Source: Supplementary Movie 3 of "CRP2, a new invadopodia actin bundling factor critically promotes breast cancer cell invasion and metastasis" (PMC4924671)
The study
The authors study CRP2 in breast cancer cells and in mice, and also test purified CRP2 on actin in a cell-free assay.

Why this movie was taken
It belongs to the cell-free part; there are no cells in it. Actin (1 µM, a 3:1 mix of unlabelled and Alexa Fluor 488-labelled actin) polymerizes with 3 µM recombinant CRP2 in a chamber coated with NEM-myosin, filmed by real-time TIRF microscopy. The grey signal is labelled actin; CRP2 is not labelled. Single panel. Green and red arrowheads were added by the authors to mark fast-growing (barbed) filament ends; colour codes the direction of elongation (green left, red right). Images were taken every 5 s; the printed clock runs from 0 to 320 sec. No scale is given for the movie.

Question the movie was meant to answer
How do actin filaments grow and arrange themselves relative to one another over time when CRP2 is present?

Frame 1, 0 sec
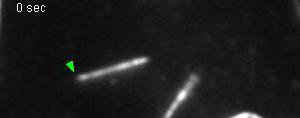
Purified actin is assembling here without cells. ATP-actin monomers add to both filament ends, but much faster at the barbed end. From known rate constants, at 1 µM actin the barbed end should gain roughly ten subunits per second while the pointed end barely grows, so the direction of elongation reveals a filament's polarity. NEM-myosin, an inactivated motor, tethers filaments to the glass without driving them along. CRP2 carries two LIM domains, and related CRP proteins are known to bind actin filaments and crosslink them into bundles. The experiment asks whether filaments that meet in the presence of unlabelled CRP2 stay together, and whether they join with the same or opposite polarity.

At the start, two short, straight filaments or thin bundles lie apart at different angles, with open space between them. The authors mark the left one's outer tip as its barbed end, growing away from its neighbour; the other's polarity is not yet assigned. That neighbour is brighter partway along and dimmer toward its free tip, which may mean several filaments already overlap there, although uneven labelling could look similar. A much brighter structure at the lower edge is probably denser actin. Growth and crosslinking cannot be judged from one frame.

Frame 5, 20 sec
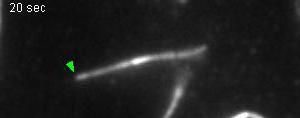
A filament from solution has been captured end-on-overlap by the tethered one, forming a two-filament assembly within seconds. A blurred, short filament drifts into the evanescent field nearby at 5 sec. By 10 sec a filament of similar length, probably the same one, is joined to the tethered filament's inner end. Elongation cannot explain this: the gain between frames far exceeds about ten subunits per second, while the marked barbed tip barely advances.

The short junction is brighter than either arm, as expected where two filaments lie side by side. It stays put while the captured arm swings from sharply bent at 10 sec to nearly in line by 15–20 sec. The contact thus withstands thermal bending, probably because CRP2 crosslinks the overlap, though without a CRP2-free control NEM-myosin could contribute. The newcomer's polarity is still unassigned. The other filament's blurred, swaying tip suggests that it too is untethered there and free to search for partners.

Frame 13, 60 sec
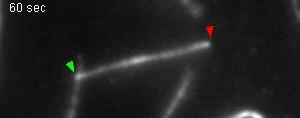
The captured filament now has a polarity: by 45 sec the authors mark its outer tip as a second barbed end, pointing opposite to the first. If both assignments hold, the bright junction is an antiparallel overlap near the two pointed ends, with both barbed ends facing outward. Outward growth would lengthen the arms but not the overlap. Neither marked tip visibly advances from 35 to 60 sec, so the evidence for growth must come later.

At 25 sec the captured arm bends down and meets the neighbour's swaying tip, but by 35 sec it is straight again and apart, so not every contact becomes a lasting crosslink. Its end is then steady and brighter, probably held nearer the glass by NEM-myosin, although an extra short overlap is possible.

Meanwhile a new filament has landed across the first barbed tip. It stays there at a steep angle without zippering into line, perhaps because tethers restrain it. The late dimming affects separate filaments too, so it is not unbundling.

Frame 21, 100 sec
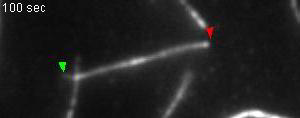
The first filament's barbed end now gives the first visible sign of elongation. By 75 sec a faint extension projects beyond the crossing filament, on the far side from the junction, where the authors have moved their marker. Monomer addition at the barbed end is the likely cause, although a dim tip dipping into the evanescent field would look similar, and no clear further advance follows by 100 sec. The extension keeps roughly the filament's own direction, so this crossing neither blocks the tip nor turns it into alignment.

The junction stays in place without obvious lengthening, as expected for an antiparallel overlap with outward-facing barbed ends. The opposite marked tip remains nearly fixed even as its shaft bows at 100 sec, supporting an anchor there, probably NEM-myosin.

Above it, a flexible filament swings in and out of focus, and by 100 sec its end points sharply toward that tip. This is a close approach, not yet a demonstrated crosslink.

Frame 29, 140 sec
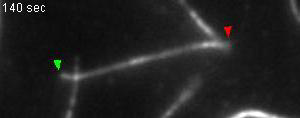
The second barbed end is now clearly elongating: from 100 to about 130 sec its tip advances steadily away from the junction, then gains little more by 140 sec as it blurs. The bright spot that marked this end at 100 sec stays put while new filament appears beyond it, so the filament is not simply sliding; monomers are being added at the tip, past what is probably a NEM-myosin anchor. This strengthens the authors' polarity assignment. The opposite barbed end gains little, and its extension mainly brightens, perhaps by settling closer to the glass. The central overlap does not lengthen, still consistent with an antiparallel pair growing outward.

The flexible filament above also reaches farther, by growth or by settling into the evanescent field, and the growing tip swings up against it at about 120 sec. Their contact persists through 140 sec at a steep angle, longer than the earlier brief encounter. CRP2 may be stabilizing it, but this filament's polarity is unmarked, and their blurred ends do not yet show whether they are aligning into a bundle or merely crossing.

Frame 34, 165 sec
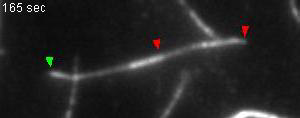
A third filament has joined the assembly and is now growing along it. Between 140 and 145 sec, a bright segment longer than the old overlap appears at the junction, far too abruptly for tip growth. The old overlap brightens by about one more filament's worth, and so does the arm just beyond it. A filament from solution was therefore probably captured sideways, already aligned along both earlier filaments. Its inner end then stays put while its other end, newly marked as barbed, creeps along the right arm and gains most visibly by 165 sec.

If the assigned polarities are right, this filament is parallel to the right-arm filament but antiparallel to the left one, so the bundle mixes both polarities. The overlap now lengthens, as expected when a barbed end elongates beside a same-polarity neighbour. CRP2 probably crosslinks the new length as it forms.

Both outer barbed ends also elongate, the left one now clearly. All three marked tips make their largest step together between 160 and 165 sec, as the whole bundle shifts sideways and the blurred right tip sharpens, so part of that step may be filament coming into the evanescent field. The right tip grows beyond its contact with the flexible filament, which keeps its steep approach; whether that filament's end has also aligned with the tip is unresolved.

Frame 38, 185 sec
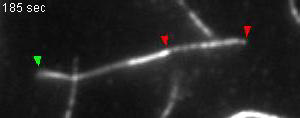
The assembly keeps growing by barbed-end elongation, but unevenly. The left end advances steadily and gains the most, extending past the crossing filament. The third filament's barbed end advances more slowly along the right arm until about 180 sec, then stops, while its inner end stays put, so the overlap has lengthened by tip growth, not by sliding, and stays aligned as it forms, as CRP2 crosslinking would predict. The outer right tip, growing earlier, now barely gains. Surface tethering or a brief pause could explain this, as could a tip lifting out of the evanescent field.

At 185 sec the bundle brightens abruptly, but the thin right arm sharpens too, so better focus or settling onto the glass is more likely than another captured filament. A slight bend appears at the same moment where the overlap ends, just where the third tip has stopped. A new NEM-myosin attachment at that point could account for the bend and perhaps the stop, although a stiffness step between two filaments and one would also bend there.

The flexible filament still approaches steeply without zippering; its end dims near the arm, so stable crosslinking there remains unproven.

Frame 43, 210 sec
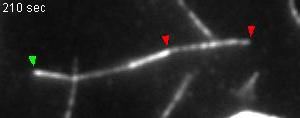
The bundle keeps its arrangement while its two outer barbed ends grow slowly by monomer addition. The left tip extends a little further past the crossing filament, and the right tip, nearly stationary through 205 sec, gains slightly by 210 sec. That supports a pause or a tip out of the evanescent field over a permanent block at 185 sec. The third filament's barbed end has not moved since about 180 sec, so the overlap stays the same length. All filaments share one monomer pool, so a local cause such as a tether is likelier than monomer depletion. A spontaneous pause is also possible: barbed ends tethered by NEM-myosin pause occasionally even without CRP2 (PMC4375888).

A new short filament arrives from solution beside the right arm at 190 sec. From 195 sec one end stays fixed while the other fans out in a blur, as expected of a filament pivoting thermally on a single attachment, probably NEM-myosin. It has not joined the bundle. Nor has the swaying lower neighbour, whose tip stays short of the arm, so neither tests whether CRP2 would crosslink them.

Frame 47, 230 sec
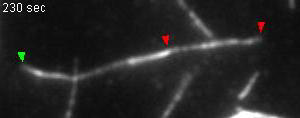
The assembly now lengthens only at its outer ends. Both outer barbed ends advance slowly to 225 sec, then appear to gain more by 230 sec. The new tips are faint, and the left one curves away from its arm, as expected of a free end held by no tether. Part of that last jump may therefore be already-grown filament dipping into the evanescent field.

The third filament's barbed end stays put, so the overlap does not lengthen. The bundle hardly moves sideways at that tip, although the left arm and the overlap's inner part swing freely, and this stillness dates from the appearance of the bend there. That points to a surface tether, probably NEM-myosin, at or near the stalled tip; whether the tether causes the stall or merely coincides with a spontaneous pause is not shown. As the left arm bows, the overlap's inner part shifts sideways without its filaments splaying apart, supporting a real crosslink, probably CRP2.

The short pivoting filament straightens and sharpens by 215 sec, then stays still: a second attachment has probably formed, through NEM-myosin or the nearby dense actin. The steep contact above still does not zipper.

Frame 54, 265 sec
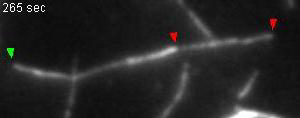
The third filament's barbed end has started growing again, so its stop was a pause, not a permanent block. It stays put until about 250 sec, then moves along the right arm through 265 sec while its inner end keeps its place. The overlap therefore lengthens by monomer addition, and the new length stays aligned with the arm, probably because CRP2 crosslinks it. The bend where the tip had stalled still does not swing sideways as the tip moves on, so the restart did not require the bundle to come free of the glass there; the pause may have ended spontaneously, or a crosslink at the tip may have let go.

The outer barbed ends do the reverse: both extend early, the left mostly by 250 sec and the right by 255 sec, then barely gain. Both become distinct where they were faint at 230 sec, so at least part of that jump was real filament. Growth is again uneven despite a shared monomer pool.

By 250 sec the lower neighbour's free end has bent toward the arm, and it holds that curve, probably on a new NEM-myosin tether. A gap remains, so it has not joined the bundle.

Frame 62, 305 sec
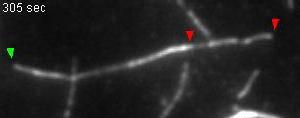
The third filament is now the only one clearly growing, and it extends the crosslinked overlap. Its barbed end moves mostly between 270 and 280 sec, almost stops until 290 sec, then advances slowly again to 305 sec. Its inner end stays put, so the overlap lengthens by tip growth, with the new length aligned along the right arm, probably through CRP2. Both outer barbed ends hold their positions, through local restraints or ordinary pauses, since monomer is evidently still available.

The bend stays where this tip had paused, and remains pinned, although the overlap now continues past it. A stiffness change at the overlap's end would have moved along with the tip, so a tether is the better explanation for the bend.

A dim gap in the outer right arm deepens. This spot has been dimmer than its surroundings since the stretch first grew, so sparse labelling or lifting off the glass is likelier than a new break, though a break held by tethers is not excluded. The steep contact still does not zipper, and the lower neighbour remains separate.

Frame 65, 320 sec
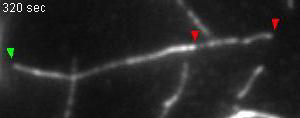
The third filament adds a last stretch to the crosslinked overlap: its barbed end advances along the right arm until 315 sec, then holds. The new length lies bright and in line with the arm, probably through CRP2. Both outer barbed ends stay still, yet monomer is available, since the short filament beside the dense actin, whose length had hardly changed since it landed, also lengthens by 315 sec. It does so only at the end away from the dense actin, the one it first pivoted on. That unmarked end is thus probably barbed, although its bright new tip could instead be a small filament landing in line.

The lower neighbour brightens abruptly along a short stretch at 315 sec, just where a faint spot beside it disappears. That spot was probably a short filament that has now been captured alongside, too fast for growth; its polarity is unknown.

By the end of the movie, the marked polarities imply both antiparallel and parallel overlaps in one bundle, as expected if CRP2 crosslinks without regard to polarity. Steep contacts never zippered, and without a CRP2-free control the movie alone cannot assign the bundling to CRP2.

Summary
Actin filaments here elongate by adding ATP-actin at their barbed ends, and they become a bundle when a neighbour lands alongside and stays. By 10 sec a filament from solution is held to the tethered one through a short overlap. It swings into line by 20 sec without detaching, probably crosslinked by CRP2. The two marked barbed ends point away from each other, so this overlap is antiparallel and does not lengthen as the arms grow, visibly from about 75 sec on the left and 100–130 sec on the right. At 145 sec a third filament appears already aligned at the junction, too abruptly for growth, and brightens it by about one filament's worth. Its inner end stays put while its marked barbed end follows the right arm, pausing at about 180–250 sec and then extending the overlap until 315 sec. Growth is uneven, and the outer tips nearly stop by about 260 sec. Filaments meeting at steep angles do not zipper. NEM-myosin tethers probably restrain several of them.

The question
The movie answers this partly. Filaments grow from barbed ends and build a bundle of mixed polarity. Opposite outward growth, clear by 185 sec against 0 and 100 sec, supports the antiparallel pair. The third filament grows in the same direction as the right arm, and at 185, 230 and 320 sec its overlap stays aligned, as expected of a parallel pair. Bundling thus occurs both by capture of preformed filaments and by growth along a neighbour. The polarities rest on the authors' markers and visible elongation. The paper's other movie of this assay also shows barbed ends marked in both directions along one bundle, but none of its movies is a CRP2-free control. With CRP2 unlabelled and no such control, the movie cannot assign the bundling to CRP2 or measure any effect on growth rate.

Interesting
The third filament's barbed end pauses for about 70 sec where the bundle bends, then passes it, while other tips grow and stall at different times. The bundle stops swinging sideways at this bend when the pause begins and stays pinned after growth resumes, so a tether there is likely. I am confident of the pause and fairly sure of the tether, but not that one caused the other, since barbed ends on NEM-myosin also pause occasionally without CRP2 (PMC4375888). Kymographs of many tips at different NEM-myosin and CRP2 densities would test it.

Two filaments stay crossed at steep angles for a minute or more without zippering, whereas captured filaments that joined were soon aligned. CRP2 may need a shallow angle, or tethers may prevent rotation. I am moderately sure of the pattern, from few contacts. Measuring contact angle against outcome with sparser tethering would separate these.

A dim spot in the outer right arm, present since that stretch grew and visible by 210 sec, deepens by 305 sec and persists at 320 sec. Sparse labelling or lifting off the glass is likelier than a tethered break; my confidence in a break is low. Two-colour actin and lower illumination would distinguish them, as would watching for new barbed-end growth into the gap.

